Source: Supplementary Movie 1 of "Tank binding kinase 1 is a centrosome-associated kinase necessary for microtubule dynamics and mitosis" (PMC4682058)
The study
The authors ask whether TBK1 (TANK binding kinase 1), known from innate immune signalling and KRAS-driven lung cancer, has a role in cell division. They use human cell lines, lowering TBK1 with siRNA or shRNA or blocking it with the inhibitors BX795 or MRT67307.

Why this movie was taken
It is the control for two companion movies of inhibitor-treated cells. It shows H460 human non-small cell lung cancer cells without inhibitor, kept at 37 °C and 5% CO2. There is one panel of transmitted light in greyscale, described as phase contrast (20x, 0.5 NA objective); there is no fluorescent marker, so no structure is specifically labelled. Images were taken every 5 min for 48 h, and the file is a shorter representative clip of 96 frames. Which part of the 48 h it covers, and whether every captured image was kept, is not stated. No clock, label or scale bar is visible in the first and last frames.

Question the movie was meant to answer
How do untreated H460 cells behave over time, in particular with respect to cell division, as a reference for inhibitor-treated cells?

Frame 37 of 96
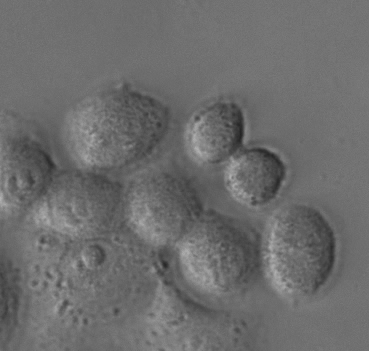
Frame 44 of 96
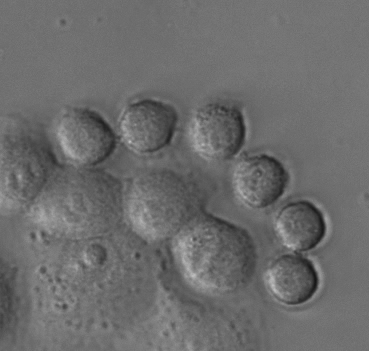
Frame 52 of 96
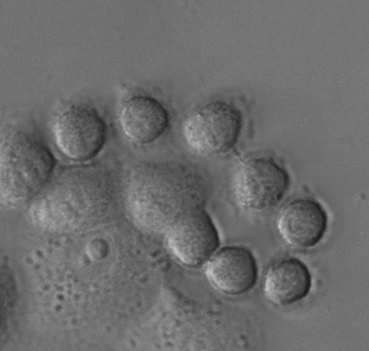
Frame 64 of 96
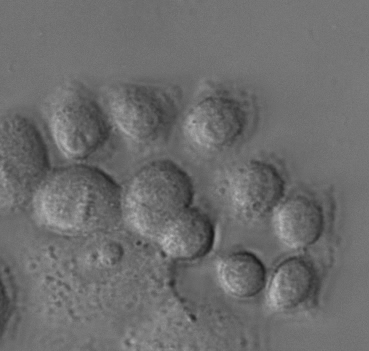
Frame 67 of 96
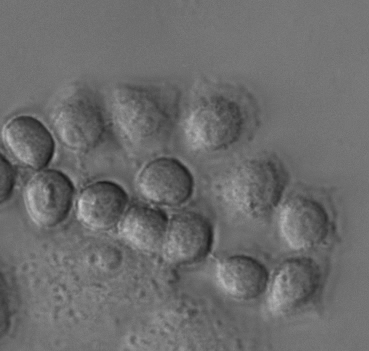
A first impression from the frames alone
Cells reach their roundest form at cleavage, not at metaphase. Frames: mothers remain broad, soft-edged ovals through the band stage (uppermost cell, frame 39; banded cell, frame 64), then become two compact, hard-edged spheres within one or two frames (41; 67). The two daughters together appear to cover less substrate than the mother did just before. Established: adherent cells usually round maximally before or at metaphase. Inference: these cells may keep substrate or neighbour adhesion through metaphase and release it in anaphase or telophase, so area loss here reports cytokinesis more than mitotic entry. The notes treat rounding as the earlier step. A tall mother under a soft focus could look flatter than it is.

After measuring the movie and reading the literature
H460 cells stay flattened until they cleave
In five of five measurable dividing cells of this control movie, lung cancer cells stayed broad until about the moment they split, so the two daughters together covered less area than the mother, whereas two HeLa cells filmed by the same group were round well before splitting.

The cause cannot be tested here: the movie has no height, adhesion or DNA marker. What can be tested is the order of shape change.

Most adherent animal cells let go of the substrate on entering mitosis and are nearly spherical by metaphase. In this control movie, five of five measurable H460 cells stay broad ovals until the last frames before division, then become compact, hard-edged balls within one or two frames. Two further dividing cells were hidden or cut off.

A sphere that splits into two equal spheres should gain 26% in projected area. Here the summed daughters covered 0.66, 0.76, 0.69, 0.81 and 0.75 of the mother's area (ellipses shown in a check, except cell E and D's misplaced daughters). Opposed edge errors keep these below 1. A halo-biased automatic contour gave 0.85, 0.85, 0.71 and 1.07 for A-D, so one cell is not firmly below 1, though all are below 1.26. If the daughters are spheres of conserved volume, the mothers were about 0.4-0.5 times as tall as wide; that is inference. In two of five cells shrinkage began before the furrow was visible, so "anaphase to telophase" is safer than "at cleavage".

Soft mothers and hard-edged daughters share frames, jitter is small, and undivided regions show no jump at division, so refocusing or dropped frames are unlikely.

Two of two HeLa control cells were round long before anaphase and their area then rose about 1.2-1.3 times, as spheres should. Label and cell line differ, so this checks the geometry, not the cause. Inhibitor movies are mixed: one measured bipolar BX795 division repeats the pattern (0.64) and another looks similar, but two tripolar BX795 cells, a third BX795 cell and one MRT cell compacted before splitting. The pattern is therefore not a fixed property of H460.

The observation is confirmed in this colony. The reader's interpretation, adhesion kept through metaphase and then released, is plausible but untested; rounding too slow for a short mitosis is the main rival.

The passages read in the source paper do not discuss cell shape, and Figs 1 and 2 do not test it. Figs 3-8 and the supplementary images were not opened. The nearest opened paper, PMC7614879, uses the same area ratio to study respreading under oncogenic Ras; PMC4949487 reports adhesions beneath mitotic HeLa bodies that vanish just before furrowing. What remains new is a measured example of late compaction in five untreated H460 cells: a new case of a known kind, of modest interest.

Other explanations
1. Optics or focus make a tall mother look flat: about 0.05. For: soft edges, single plane. Against: A's hard-edged daughters and soft-edged B and C mothers share frames 35-40; hand-measured edge errors do not bring any ratio to 1.26.
2. Volume loss at division, or daughters elongated along the viewing axis: about 0.05. Against: daughters lie side by side and are near-circular; the published volume trend is a minimum at metaphase with recovery into cytokinesis (PMC2198941, abstract). Daughter height is untested.
3. Rounding is merely too slow for a short mitosis: about 0.35. For: A goes from rising body to cleavage in about 6 frames; tripolar BX795 cells, which take longer, compact earlier. Against: body area rises towards the band stage in 4 of 4 control cells.
4. Neighbours hold cells flat: about 0.1 as the main cause. Against: A and B, with mostly free borders, behave like D and E, in contact.
5. Dropped frames hide a rounded metaphase: about 0.05. Against: no jump in undivided regions; a part-way furrow is caught in A (34) and D (49), already compact.
(3 and 4 compete with retained adhesion as cause; 1, 2 and 5 compete with the flattening itself.)

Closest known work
Nearest opened: PMC7614879 (passages) uses the same ratio, post-anaphase over metaphase cell area, in Ras-inducible cells; oncogenic Ras speeds rounding and respreading. Difference: there the topic is daughters respreading within 10 min; here area falls at cleavage.
PMC4949487 (opened passages): adhesions beneath mitotic HeLa bodies lost just before furrow ingression; greater spreading on high fibronectin. Difference: not H460, no summed-area drop in the passages read.
PMC3763371 (opened passages): Ect2 in mitotic rounding, with adhesion loss through Rap1 inhibition as a separate requirement. Difference: perturbed cells; ours are untreated.
Abstracts only: PMC7063569 (Ras-MEK-ERK enhances rounding); PMC10104879 and PMC9106588 (adhesion loss at entry precedes rounding); PMC2198941 (volume minimum at metaphase).
Incompletely rounded mitosis in PtK and NRK lines is from memory, not tested by reading.
Left as new: only the measured order and summed-area drop in five untreated H460 cells.

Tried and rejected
Local-texture thresholding merged cells with neighbours. Automatic radial contours enclosed the daughters' halo and leaked in C; not used for the final numbers, but their results (A 0.85, B 0.85, C 0.71, D 1.07) are reported because D goes against. Dropped frames tested, not supported. D's daughter ellipses were drawn at a wrong position in a check, so they have no valid overlay; they were sized from a check. HeLa threshold 70 gave a lower ratio (about 1.2) by following spindle tubulin more than the cell outline, and was set aside. F and the far left cell not measured. One search for H460 mitotic shape found nothing relevant.

